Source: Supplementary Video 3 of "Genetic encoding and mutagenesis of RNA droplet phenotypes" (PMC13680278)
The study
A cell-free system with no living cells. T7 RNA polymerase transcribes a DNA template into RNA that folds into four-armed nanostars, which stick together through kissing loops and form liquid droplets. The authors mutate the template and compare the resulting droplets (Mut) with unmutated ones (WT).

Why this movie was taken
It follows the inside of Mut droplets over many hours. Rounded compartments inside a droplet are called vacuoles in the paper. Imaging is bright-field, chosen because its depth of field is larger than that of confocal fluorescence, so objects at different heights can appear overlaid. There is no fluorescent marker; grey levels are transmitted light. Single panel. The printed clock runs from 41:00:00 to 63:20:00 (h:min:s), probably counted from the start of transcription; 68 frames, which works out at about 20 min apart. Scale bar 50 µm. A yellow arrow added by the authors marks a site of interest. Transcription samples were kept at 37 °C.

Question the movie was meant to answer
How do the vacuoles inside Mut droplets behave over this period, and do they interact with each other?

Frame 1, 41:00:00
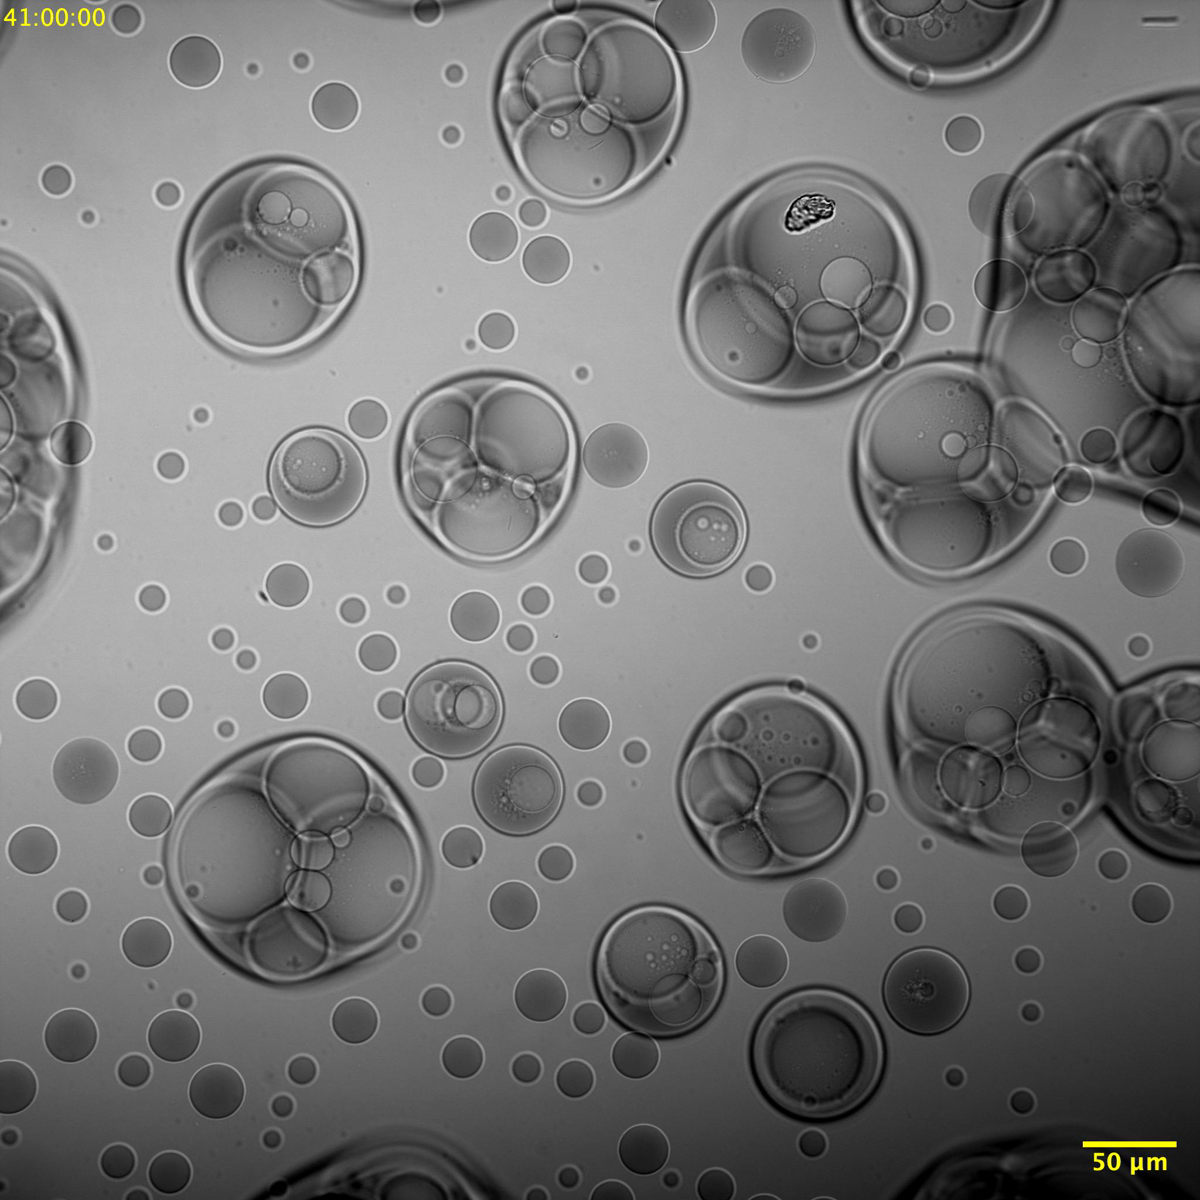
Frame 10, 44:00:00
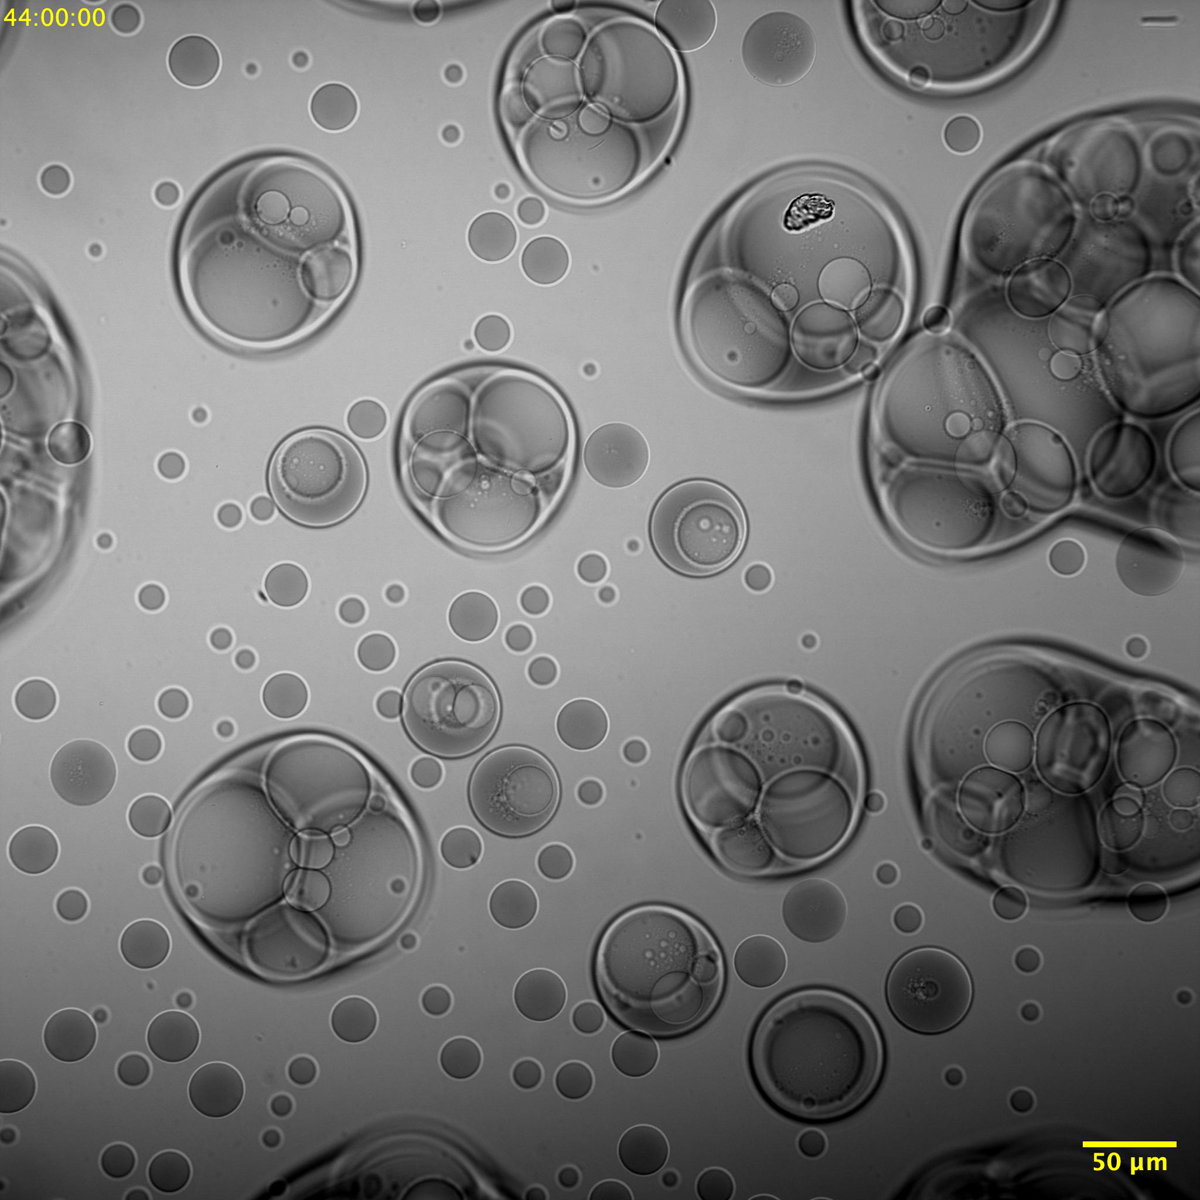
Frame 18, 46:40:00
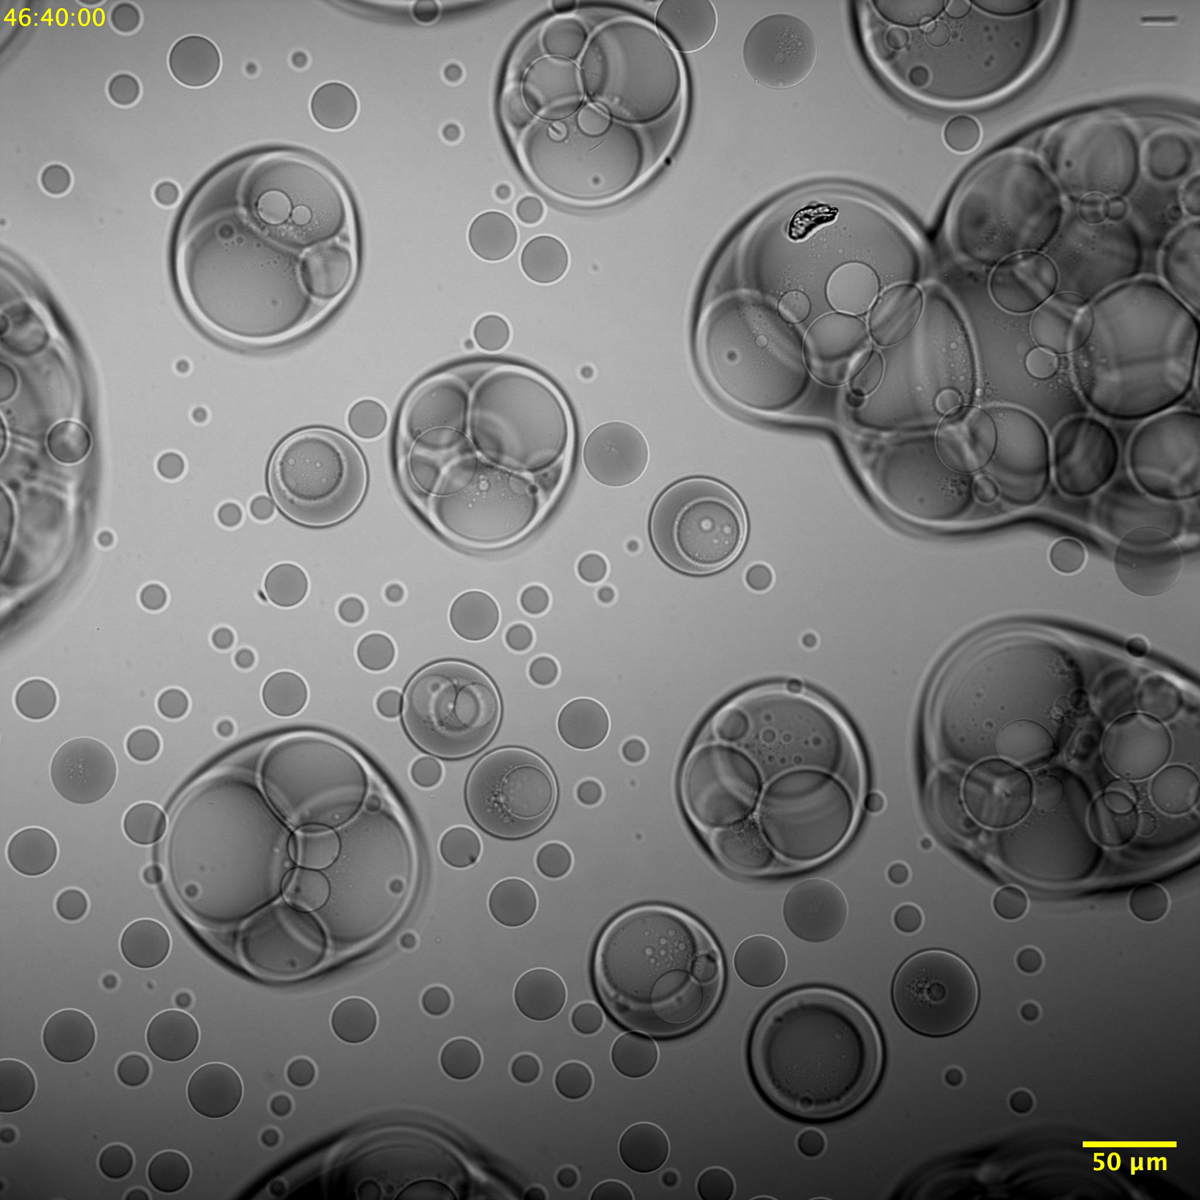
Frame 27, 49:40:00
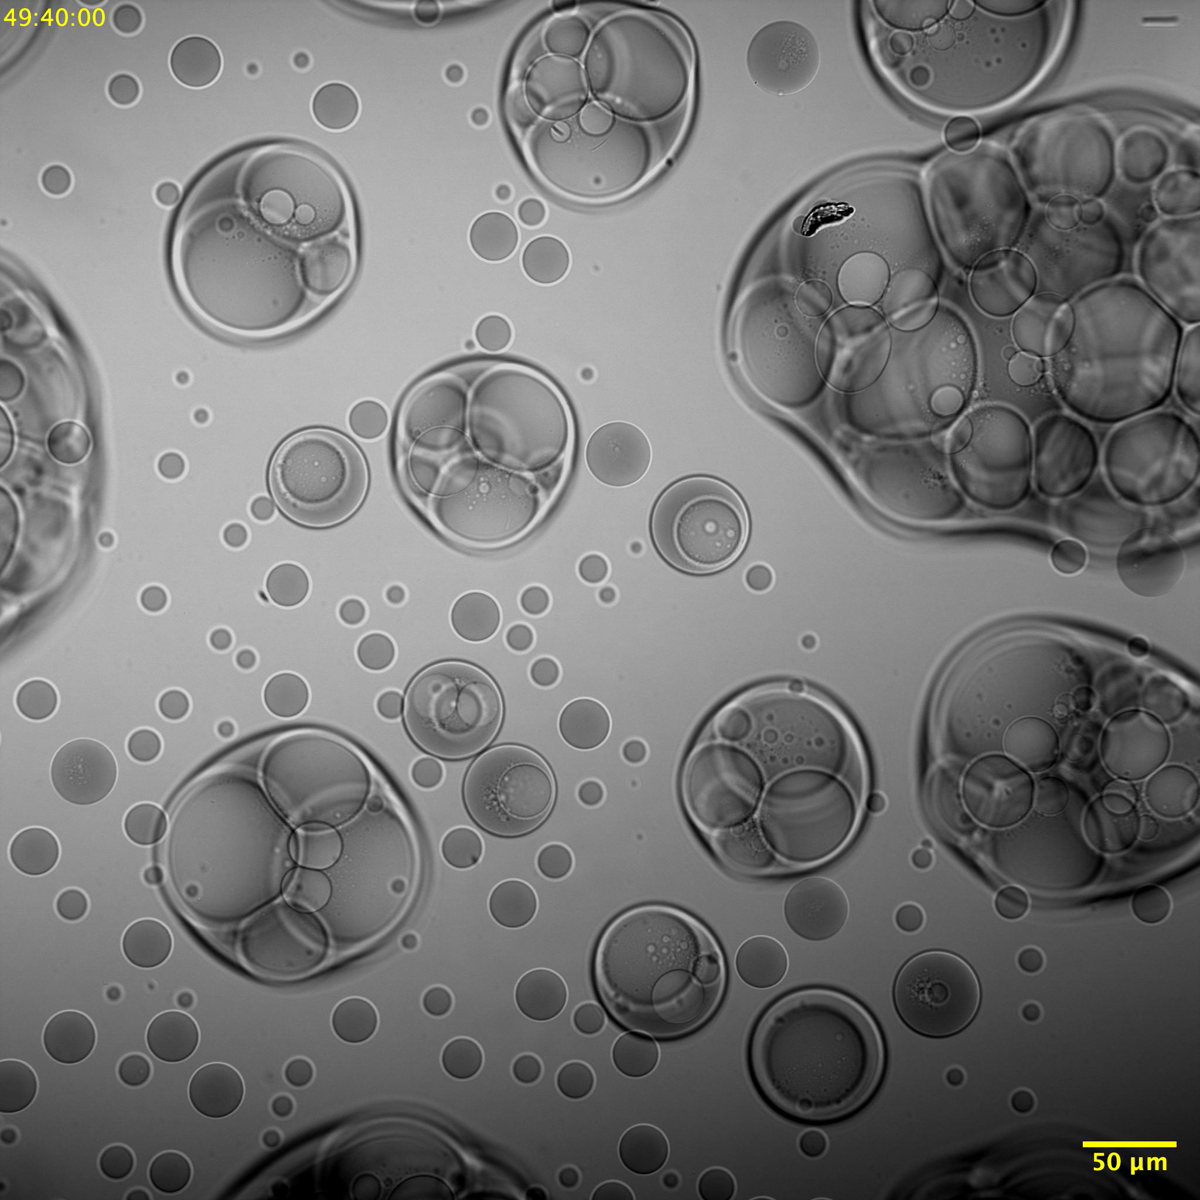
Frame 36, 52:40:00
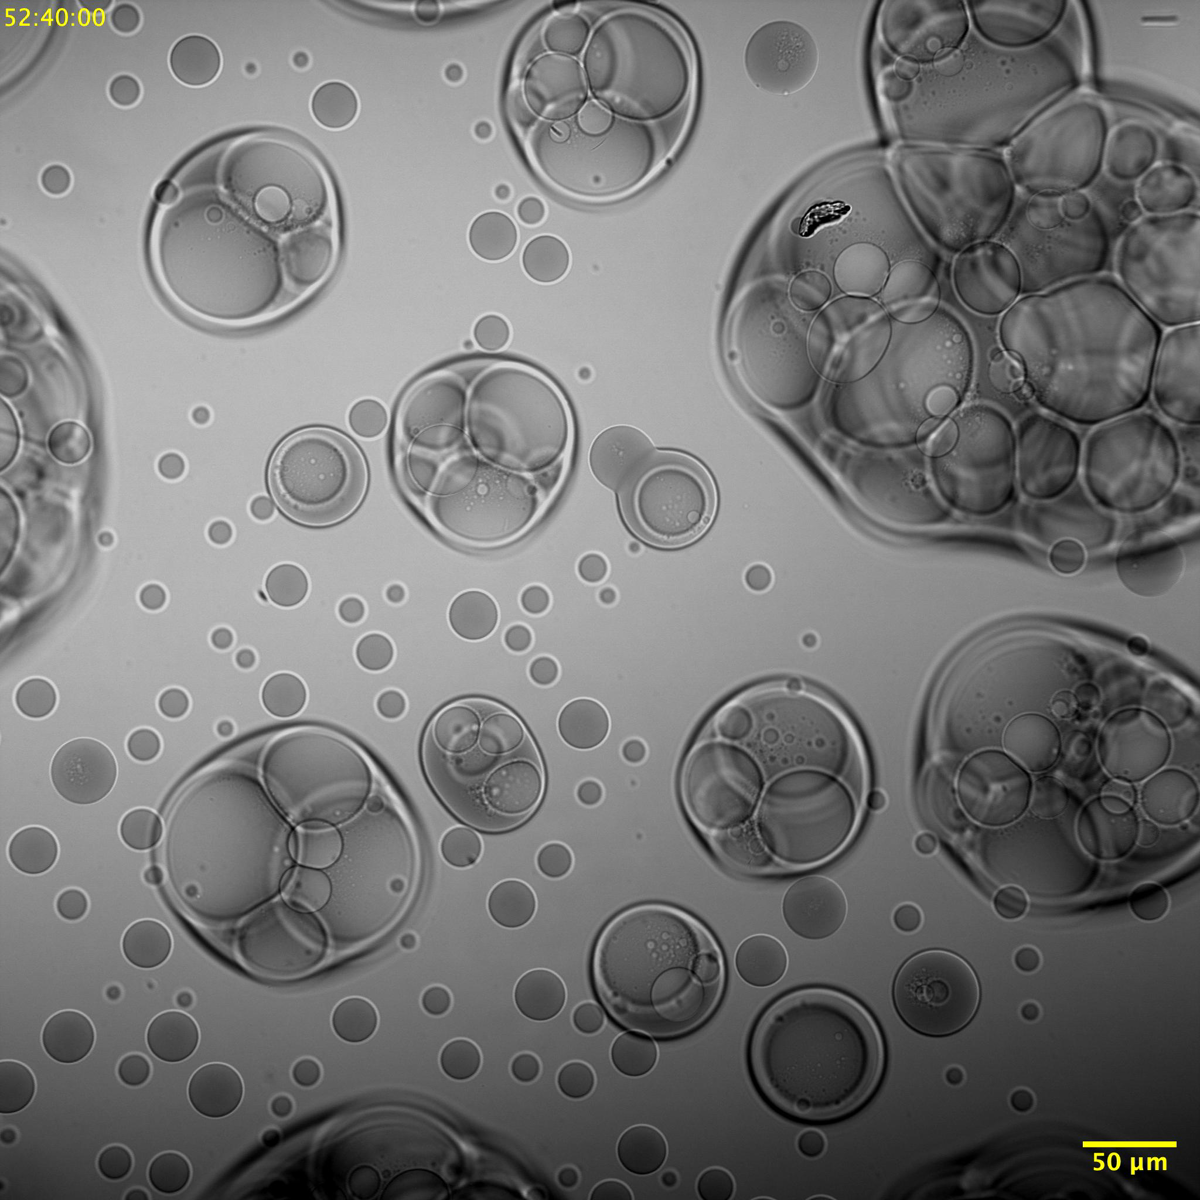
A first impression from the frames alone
Vacuolated droplets travel while uniform droplets stay in place. Seen: the small uniform droplets keep almost the same constellation for 22 h. Several vacuolated droplets move by roughly 15-25 µm (read by eye from the sheets). The upper-left isolated droplet drifts up and outward, mostly between about 46 and 53 h. The ring droplet moves toward its uniform neighbour from about 51 h. The bottom droplet approaches its ring-shaped neighbour after about 56 h. Because the uniform droplets stay put, stage drift or bulk flow is a poor explanation. Inference: RNA-dense uniform droplets may be sedimented and stuck to the floor, while vacuoles make droplets lighter, rounder or less adherent, so that weak flows or internal rearrangement can move them. If so, vacuolation would set how often droplets meet and fuse. The earlier notes treat isolated droplets as static.

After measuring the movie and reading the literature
Droplets with internal vacuoles drift; plain ones stay
In one field of RNA droplets, 12 of 16 tracks of droplets containing vacuoles moved more than 3 µm over up to a day against 4 of 20 tracks of smaller plain ones; the source paper already reports this movement, and here vacuoles and droplet size cannot be told apart.

What could not be tested comes first. From 41 h on, no plain Mut droplet in the tracks is as large as the vacuolated ones, and no movie shows floor contact or flow. Why the droplets move is therefore open.

What is seen agrees with the first reader. In the confocal movie of the same field, 12 of 16 vacuolated tracks moved more than 3 µm after 41 h, against 4 of 20 tracks of plain, smaller droplets. Stage drift is negligible. The upper-left droplet travelled 26 µm and the ring 13 µm before fusing. The bottom droplet moved about 20 µm, beginning when it fused with a small stationary neighbour. Two ringed droplets with obvious vacuoles hardly moved, and two plain ones moved 8-11 µm.

The paper already reports this: its abstract and Fig. 5 describe movement of vacuolated Mut droplets, greater than WT, leading to more fusion. The finding is not new.

The first reader's cause, that vacuoles loosen droplets from the floor, is not established. Vacuole fraction adds little once radius is known (partial 0.05, CI -0.15 to 0.29), while radius retains some weight (0.27, CI 0.07 to 0.42). Radius alone fails as well: WT droplets of R 25-35 µm moved 0.18 µm per 6 h against 2.9 µm for vacuolated Mut ones. Seven Mut windows of that size began without a vacuole, but six gained one within the window. That fits the authors' view that vacuole growth goes with motion, and I withdrew an earlier claim that a vacuole may not be needed.

The authors propose that growing vacuoles shift mass within the droplet. In 37 of 42 large moves (26 tracks) the vacuoles and the RNA centroid both travelled along with the outline. In their Video 6 droplet the outline moved about 27 µm, the vacuole 24 and the RNA 31, although their opposed angle is recovered (172° at 6 h). In the public field only 16 of 42 large moves had opposed angles, against the peak near 180° in most of their seven fields; my vacuole centre is area-weighted, theirs is not. Translation of the whole body suggests an outside force or changing floor contact. That is an inference from single planes, where outline and RNA centroids are partly tied.

DNA nanostar droplets freed from glass move when vacuoles pop (PMC10275875), a faster, different process. Z-stacks of floor contact, tracer beads and size-matched Mut droplets would decide.

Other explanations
1. Vacuole growth shifts mass inside the droplet (the paper). For: alpha histograms peak at 174-180° in most of the seven fields (Supplementary Fig. 25); Video 6 gives median alpha 172° at 6 h in my pipeline; and of 7 large Mut windows with no vacuole at the start, 6 gained one during the window, the biggest move (9.6 µm) going with one of the largest gains. Against it as sole cause: 40 of 42 windows have the RNA centroid travelling along, and only 16 of 42 large moves have alpha above 90° (area-weighted vacuole centre, unlike the paper's unweighted mean). About 35%.
2. Lighter or less adherent vacuolated droplets (first reader). For: overhang above stationary droplets. Against: partial correlation of vacuole fraction 0.05, CI -0.15 to 0.29, and two still rings. Test needed: z-stacks; not available. This is the adhesion route of the 35% above.
3. Size alone. Against: WT droplets. About 5%.
4. Attraction to neighbours. Mean cosine -0.08 over 53 moves, p=0.79. About 5% at a distance; at contact fusion does move a droplet.
5. Post-fusion relaxation. The paper's Mut relaxation times reach roughly 2 h (Supplementary Fig. 6); dropping 6 h after each track start leaves medians of 2.5 µm (R 25-35) and 3.4 µm (R 35-70). Contributes, not enough.
6. Stage drift: excluded. A flow that moves only weakly held droplets is not excluded.

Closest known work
PMC13680278 (source, opened): same phenomenon and same link to fusion; it compares Mut with WT and credits internal mass redistribution. PMC10275875 (opened by passages): DNA nanostar droplets that are de-adhered from glass move in bursts when vacuoles pop. Same: vacuole-linked motion of nucleic-acid droplets above a floor, and vacuoles described as less dense than the droplet. Differs: bursts at 29-176 nm/s driven by popping; here micrometres per hour with vacuoles that persist. Seen in searches only, not opened: PMC12412170, PMC13256346. Left as new: only the within-field size confound and the co-travelling RNA centroid, both from one public Mut field plus one example droplet.

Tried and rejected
Withdrawn from my first draft: that motion may not need a vacuole. The 7 large Mut windows without a vacuole all begin within 2 h of the 9.7 h start, and 6 of 7 show one by the end; the single one that stayed plain moved 1.8 µm. Also rejected: bright-field outline tracking of vacuolated droplets; attraction to nearest neighbour; post-fusion relaxation as the whole cause; noise forcing alpha to 180° in still droplets (median 100°). A first tracking run gave no output and was redone at half resolution.

